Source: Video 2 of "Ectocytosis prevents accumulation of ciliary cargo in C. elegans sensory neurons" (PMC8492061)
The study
The authors express fluorescent proteins in chosen ciliated sensory neurons of living worms and ask whether, where and how these neurons release extracellular vesicles, and where any released material goes.

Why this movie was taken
It is part of the live imaging of IL2 neurons, whose ciliated endings lie in the nose. The worm (day 1 adult) expresses two markers in IL2: mEGFP, which fills the cytoplasm, and TSP-7-wrmScarlet, a tagged tetraspanin (membrane protein). It was immobilised with 10 mM tetramisole, which paralyses muscle but does not block ATP-dependent processes. Left panel: mEGFP in green and TSP-7-wrmScarlet in magenta (overlap looks white), over a faint grey image of the worm. Right panel: mEGFP alone, inverted, so signal is dark. Yellow arrowheads were added by the authors at the cilia tip. Single confocal plane, one frame about every 0.94 s, for about 3 min; the clock is printed in seconds. Scale bar 5 µm.

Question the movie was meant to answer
What, if anything, changes at the IL2 cilia over these minutes, and which of the two markers is involved?

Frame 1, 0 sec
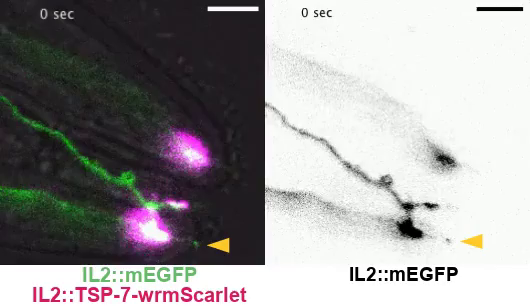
The IL2 neurons are inner labial sensory cells, six in the worm, each sending a dendrite to the nose that ends in a cilium. In general this cilium grows from a swollen periciliary region, passes through a channel made by sheath and socket glia, and reaches the outside through a cuticle pore; electron microscopy puts the IL2 cilium at only about 2.8 µm, with an exposed tip (PMC3965213). Motors and a transition zone at the base regulate which membrane proteins enter it. From other work, IL2 cilia shed extracellular vesicles from their tips, and ciliated neurons can also shed at the base, where glia may take up the material (PMC12633741). The experiment asks whether tip membrane or cytoplasm changes while muscle is paralysed but ATP-driven traffic continues.

Here one dendrite is in focus. Cytoplasmic mEGFP fills its shaft, a side swelling and its distal end, while TSP-7-wrmScarlet is scarcely detectable along the shaft but strong in the short process beyond, probably the ciliary base and perhaps the start of the cilium. TSP-7 is therefore concentrated distally. Two broader TSP-7-rich endings, with mEGFP cores, probably are the ciliary bases of other IL2 cells partly out of focus; their haloes could be blur, periciliary membrane or glial material. At the arrowhead, about 2.7 µm ahead of the lower ending and so about one cilium length away, a tiny mEGFP spot marks a ciliary tip, without obvious TSP-7. One frame cannot show whether it is attached, growing or released.

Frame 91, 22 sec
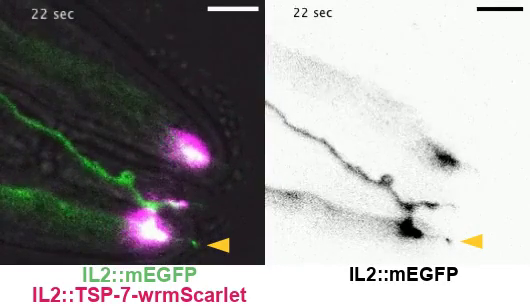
The IL2 tip marked by the arrowhead holds its cytoplasm in place for these 22 seconds and probably begins to gain more. The mEGFP spot stays at the same distance from its ending, while its total signal rises by about 15%, a gain visible across several frames although single frames flicker by nearly as much. A free vesicle this small would probably diffuse away within seconds, so the spot is more likely a ciliary tip or a bud still tethered to it. A faint mEGFP trace leading back toward the ending supports this. TSP-7 does not rise with the mEGFP there.

The neighbouring cilium also carries a very thin mEGFP thread beyond its TSP-7-rich part, present from the start and so not new growth. The TSP-7-rich process is therefore probably the ciliary base, with the thread being most of the cilium, poorer in TSP-7. That base loses about a tenth of its TSP-7 signal while its mEGFP hardly changes, which fits bleaching of wrmScarlet as well as any real loss of the protein. The dendrite and its side swelling are steady, and no release is visible.

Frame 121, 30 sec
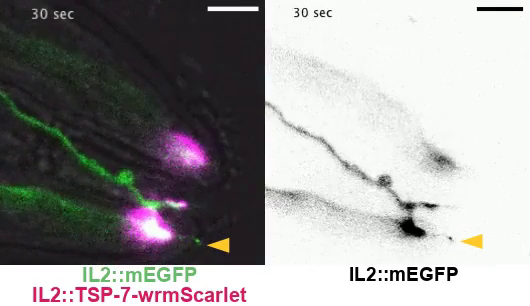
The IL2 tip at the arrowhead keeps its small pool of mEGFP for another 8 seconds without releasing it. The spot stays ahead of its ending and adds nothing measurable beyond the gain of the first 22 seconds, so filling is either slow or intermittent. The thin mEGFP trace between ending and spot is easier to follow by 30 seconds, which favours a continuous cilium with cytoplasm in its tip, or a bud still joined to it, over a free vesicle. TSP-7 is still not clearly detectable at the spot.

The IL2 ending on the other side of the nose loses much of its mEGFP core, and its TSP-7 dims less, between 29 and 30 seconds. The endings shift slightly together at the same moment, so the nose probably moved a little relative to the focal plane; this is weak evidence for cytoplasm leaving the cell. The in-focus dendrite and its side swelling are otherwise unchanged.

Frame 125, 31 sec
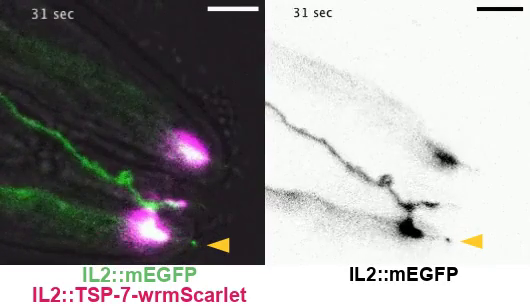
The IL2 cell on the other side of the nose has not lost its cytoplasm: its mEGFP core is back within about one second, and its TSP-7 brightens too. Refilling or new synthesis is unlikely to restore both markers together that fast, so the dip in the last note was almost certainly the ending leaving the focal plane and returning. With the ending back in focus, a faint mEGFP thread extends beyond its TSP-7-rich part, as in the in-focus neighbour. This supports a shared layout in these cells, with TSP-7 concentrated at the ciliary base and a thin, TSP-7-poor cilium ahead of it that still contains cytoplasm.

The tip at the arrowhead keeps its mEGFP spot and moves back very slightly together with its ending, so their spacing is preserved. This fits an attached tip or tethered bud, although a vesicle trapped in the cuticle pore would also move with the nose. The spot neither grows clearly nor leaves, and TSP-7 is still not clearly detectable there.

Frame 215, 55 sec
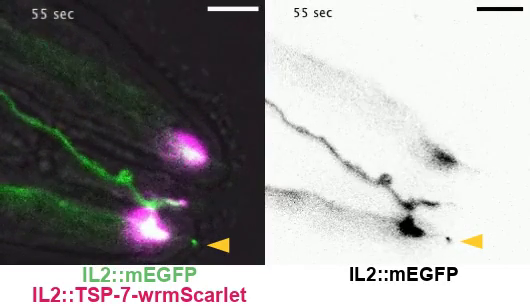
The IL2 tip at the arrowhead is slowly filling with cytoplasm, without releasing any. Its mEGFP rises by almost a third over these 24 seconds while the spot widens only slightly, so delivery is slow but resolvable. The spot also stays on its tether: at about 40 seconds the nose twitches, the spot swings about 0.4 µm relative to its ending, and it returns to its place within a second or so. A loose vesicle would be unlikely to come back so exactly, so an attached tip or tethered bud is favoured, although material trapped in the pore is not excluded. TSP-7 does not rise with the mEGFP there.

In the in-focus neighbour, TSP-7 is most distinct from mEGFP at the far end of its short TSP-7-rich process. That balance is drifting in one direction: TSP-7 falls by about 15% while mEGFP in the same process holds, so focus alone is a poor explanation and bleaching of wrmScarlet is likelier than tetraspanin transport, which this movie cannot rule out. Both broad TSP-7 pools dim slightly too. The dendrite and its side swelling are steady.

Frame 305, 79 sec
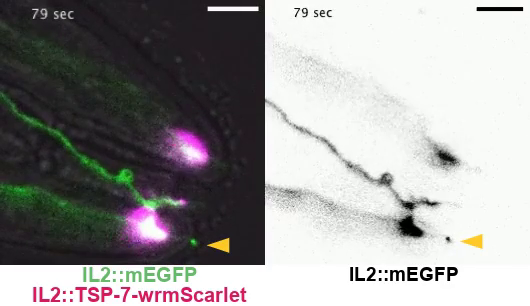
The IL2 tip at the arrowhead goes on filling, gaining another fifth or so of mEGFP in 24 seconds with no release. The spot widens a little, stays about equally far from its ending, and TSP-7 does not rise with it. In mammalian primary cilia, free GFP diffuses at about 3.6 µm²/s (PMC5693955), so an openly connected tip a few micrometres away should equilibrate in seconds. Filling over tens of seconds therefore suggests that the tip itself is slowly enlarging, as a small bulge would while membrane is added, or that a narrow neck restricts entry. A gradual improvement in focus could add to the signal, but mEGFP in the other IL2 structures does not rise in step.

The in-focus neighbour now shows a fine mEGFP projection rising from its ciliary base, absent or barely visible at 55 seconds. It could be a small membrane protrusion or another process drifting into the plane. The side swelling on its dendrite keeps a paler centre throughout, probably around an organelle that excludes mEGFP. TSP-7 keeps fading gradually in its base while mEGFP there holds, again most simply by bleaching.

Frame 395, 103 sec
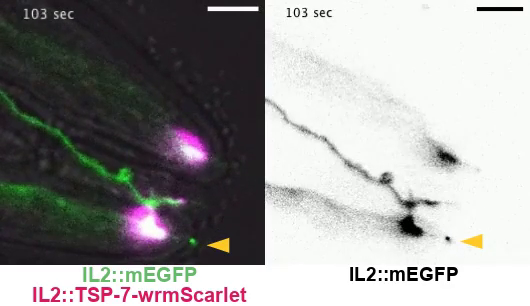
The IL2 cilium on the other side of the nose has probably begun to collect cytoplasm at its tip. Its fine mEGFP thread was visible earlier with a bare end; from about 85 to 90 seconds a faint dot at that end rises above its earlier level, which had been flat, and is stronger again by 103. The mEGFP core of its ending does not brighten over the same time, so better focus is a weaker explanation than local filling. The gain is still small.

The tip at the arrowhead retains its cytoplasm, adding perhaps a tenth at most, and nothing leaves it. It keeps its distance of roughly 3 µm from the TSP-7-rich ending. At about 97 seconds a nose twitch swings it some 0.4 µm and it returns, as a tethered bud would. TSP-7 does not rise at either tip.

The fine mEGFP projection on the in-focus neighbour's ciliary base is now at its clearest. TSP-7 in that base continues to fade, but its mEGFP does not follow, and the dendrite and side swelling are steady.

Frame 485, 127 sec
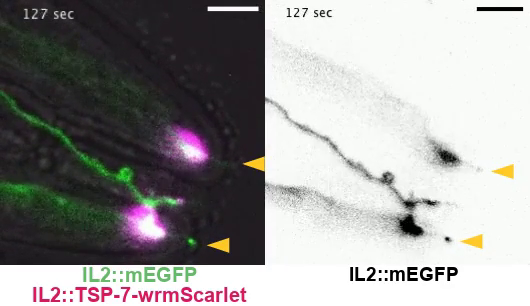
The second IL2 cilium, on the other side of the nose, is steadily filling its tip with cytoplasm. Its mEGFP dot stays at the same place ahead of the ending and is clearly brighter than at 103 seconds, while the mEGFP in the ending behind it is unchanged. The authors' new arrowhead, from 116 seconds, singles out this tip.

The first tip also goes on filling, with another 15 to 20% of mEGFP and a wider spot, now about 0.46 µm across, though still without release. At about 113 seconds it swings briefly with the nose and returns, so it remains tethered. The two tips therefore behave alike but out of step, the second starting roughly a minute and a half later, which fits each cilium building its own bud better than a change in focus shared by the whole nose.

TSP-7 does not rise at either tip, so neither shows a tetraspanin-rich bud, and its signal in the proximal pools keeps fading gently. The fine mEGFP projection on the in-focus cell's ciliary base weakens again; whether it retracts or leaves the plane cannot be told.

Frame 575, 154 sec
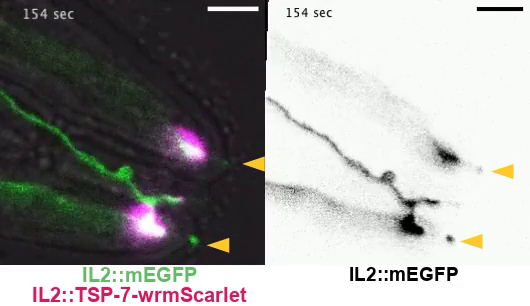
Both marked IL2 tips keep gaining cytoplasm through this interval, as growing buds would. On the other side of the nose, the second tip's mEGFP climbs steadily and roughly doubles above its bare-thread level by 154 seconds, becoming a distinct dot at the far end of its thread. The first tip gains nearly another fifth and broadens to about 0.6 µm while its centre becomes no denser, and it sits slightly farther from its ending, by some 0.15 µm.

Swelling of the tip membrane, with cytoplasm flowing in from the shaft, would produce this and could precede budding. A slight focus change may contribute to the first spot's breadth, but it would not easily raise the total mEGFP at both tips while the endings stay constant. Neither spot detaches; a nose twitch at about 137 seconds displaces the first one and it comes back. TSP-7 does not rise with the mEGFP at either tip, so the visible filling involves cytoplasm without detectable tetraspanin delivery. The fine projection on the in-focus cell's base has almost vanished.

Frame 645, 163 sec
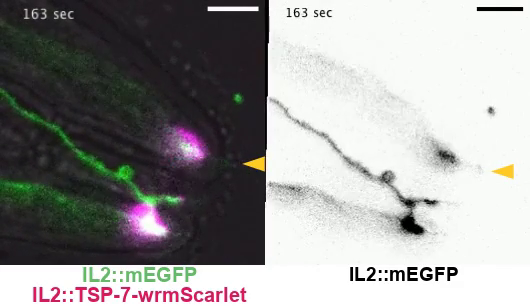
The IL2 cilium whose tip was marked first releases its terminal cytoplasm as an extracellular vesicle. The bud holds until 160 seconds, broad and edging slightly outward, and swings and recovers once at 159. Half a second later the tip is bare and a compact mEGFP dot lies in the fluid just outside the nose, 8 µm away; in the next frame, still at 161, it is 15 µm away. Its total mEGFP is close to that of the bud, and no other source emptied, so the origin is fairly secure although the scission itself fell between frames. Soluble mEGFP would disperse at once, so the dot must be membrane-enclosed.

A speed near 15 µm/s over two steps is far beyond diffusion, so flow carried it round the front of the nose. It then backs up about 2 µm and hovers until 163 seconds. A faint thread still runs forward from the ending, so only the tip was cut off.

The vesicle carries no detectable TSP-7, though fading of wrmScarlet could hide a little. The second tip keeps its dot; it dims at 163 together with its ending, which indicates focus loss.

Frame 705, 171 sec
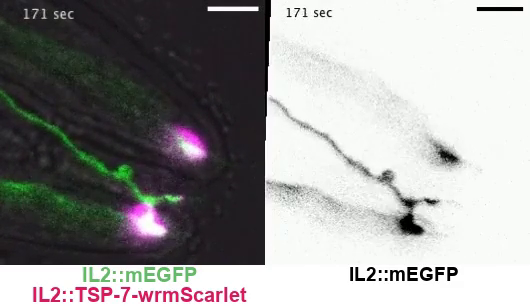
The second IL2 cilium, on the other side of the nose, now sheds its terminal cytoplasm too. Its mEGFP dot is back in focus by 164 seconds, so the fading at 163 was focus loss, and it stays at the tip until the first frame at 168, when it is pulled about 0.3 µm outward. Half a second later it is free, 2.4 µm away just outside the nose, with much the same total mEGFP, about a quarter of the first vesicle's. It is then carried 4 to 7 µm per half second, back along the side of the nose, and is last seen at 170.

The first vesicle hovers within about 1.5 µm until 167. It starts to move in the same frame that the second bud is pulled outward, then travels 7 and 5 µm in successive half seconds along much the same path, and is out of view by 170. Diffusion cannot do that, so a surge of external fluid probably carried both, and may have helped pull the second bud from its tether.

A faint mEGFP thread remains ahead of the second ending, back at its bare early level, so the cilium lost only its tip. TSP-7 is undetectable on either vesicle and its proximal pools do not change in these seconds, so the visible cargo is cytoplasmic.

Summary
IL2 neurons end in short cilia that reach the nose surface. TSP-7 concentrates at the ciliary bases, while cytoplasmic mEGFP continues along thin cilia that are poorer in TSP-7. The first tip fills with cytoplasm almost continuously: its mEGFP rises about 2.7-fold between 0 and 154 sec and its spot widens from about 0.36 to 0.6 µm, while mEGFP in the endings and dendrite changes little. On the other side of the nose, the second tip stays bare until about 85 sec, then brightens steadily until after 160. Nose twitches repeatedly swing the first spot by about 0.3–0.4 µm and it returns, as a tethered bud would.

The first bud leaves between 160 and 161 sec and is caught in transit, 8 and then 15 µm away. The second leaves at 168 and is followed until 170. Each free dot holds about as much mEGFP as the bud just lost, and thin threads remain where the tips were. The cilia therefore shed cytoplasm-filled extracellular vesicles from their tips.

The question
Cytoplasm, reported by mEGFP, accumulates at two IL2 ciliary tips over one to two and a half minutes and is then lost within about half a second. TSP-7 does not rise at the tips with it and is not detectable in the released dots. The movie answers this well for mEGFP: growth, loss and free vesicles are all seen, although each scission fell between frames. It answers less well for TSP-7. Early frames taken together hint at a trace of TSP-7 at the first tip, and its signal fades everywhere during the movie, so a little TSP-7 in the vesicles cannot be excluded. In a companion movie of the same markers (Video 3), a larger tip bud visibly carries both.

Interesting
1. The cilia lost their buds about seven seconds apart. The first vesicle began to move in the same frame that the second bud was pulled outward, and both vesicles then followed nearly the same path back along the nose at roughly 8–15 µm/s. A surge of fluid probably carried them and may detach ripe buds; coincidence is possible. High confidence in flow, low to moderate in flow as the trigger. Test: apply controlled flow and time releases across many worms.

2. The tips filled over minutes, although soluble GFP crosses a cilium this short in seconds at the rate measured in mammalian cilia (PMC5693955). Membrane supply or slow swelling may set the pace, or a narrow neck may restrict entry. High confidence in slow growth, low in the mechanism. Test: bleach the tip and measure recovery; image volumes in motor mutants.

3. TSP-7 signal in the in-focus ciliary base fell by about 60% while mEGFP in the same place stayed within a few per cent; the broader, brighter endings dimmed less. Steady mEGFP argues against focus drift. Bleaching is likeliest, since TSP-7 also fades in Video 3; removal of TSP-7 is possible. Test: vary the laser dose, or swap the fluorescent tags.

4. A fine mEGFP projection appeared on the in-focus cell's ciliary base after about 55 sec, was clearest near 103 and had almost gone by 154. It may be a transient protrusion or a process crossing the plane; low confidence in either. Test: image volumes over time.

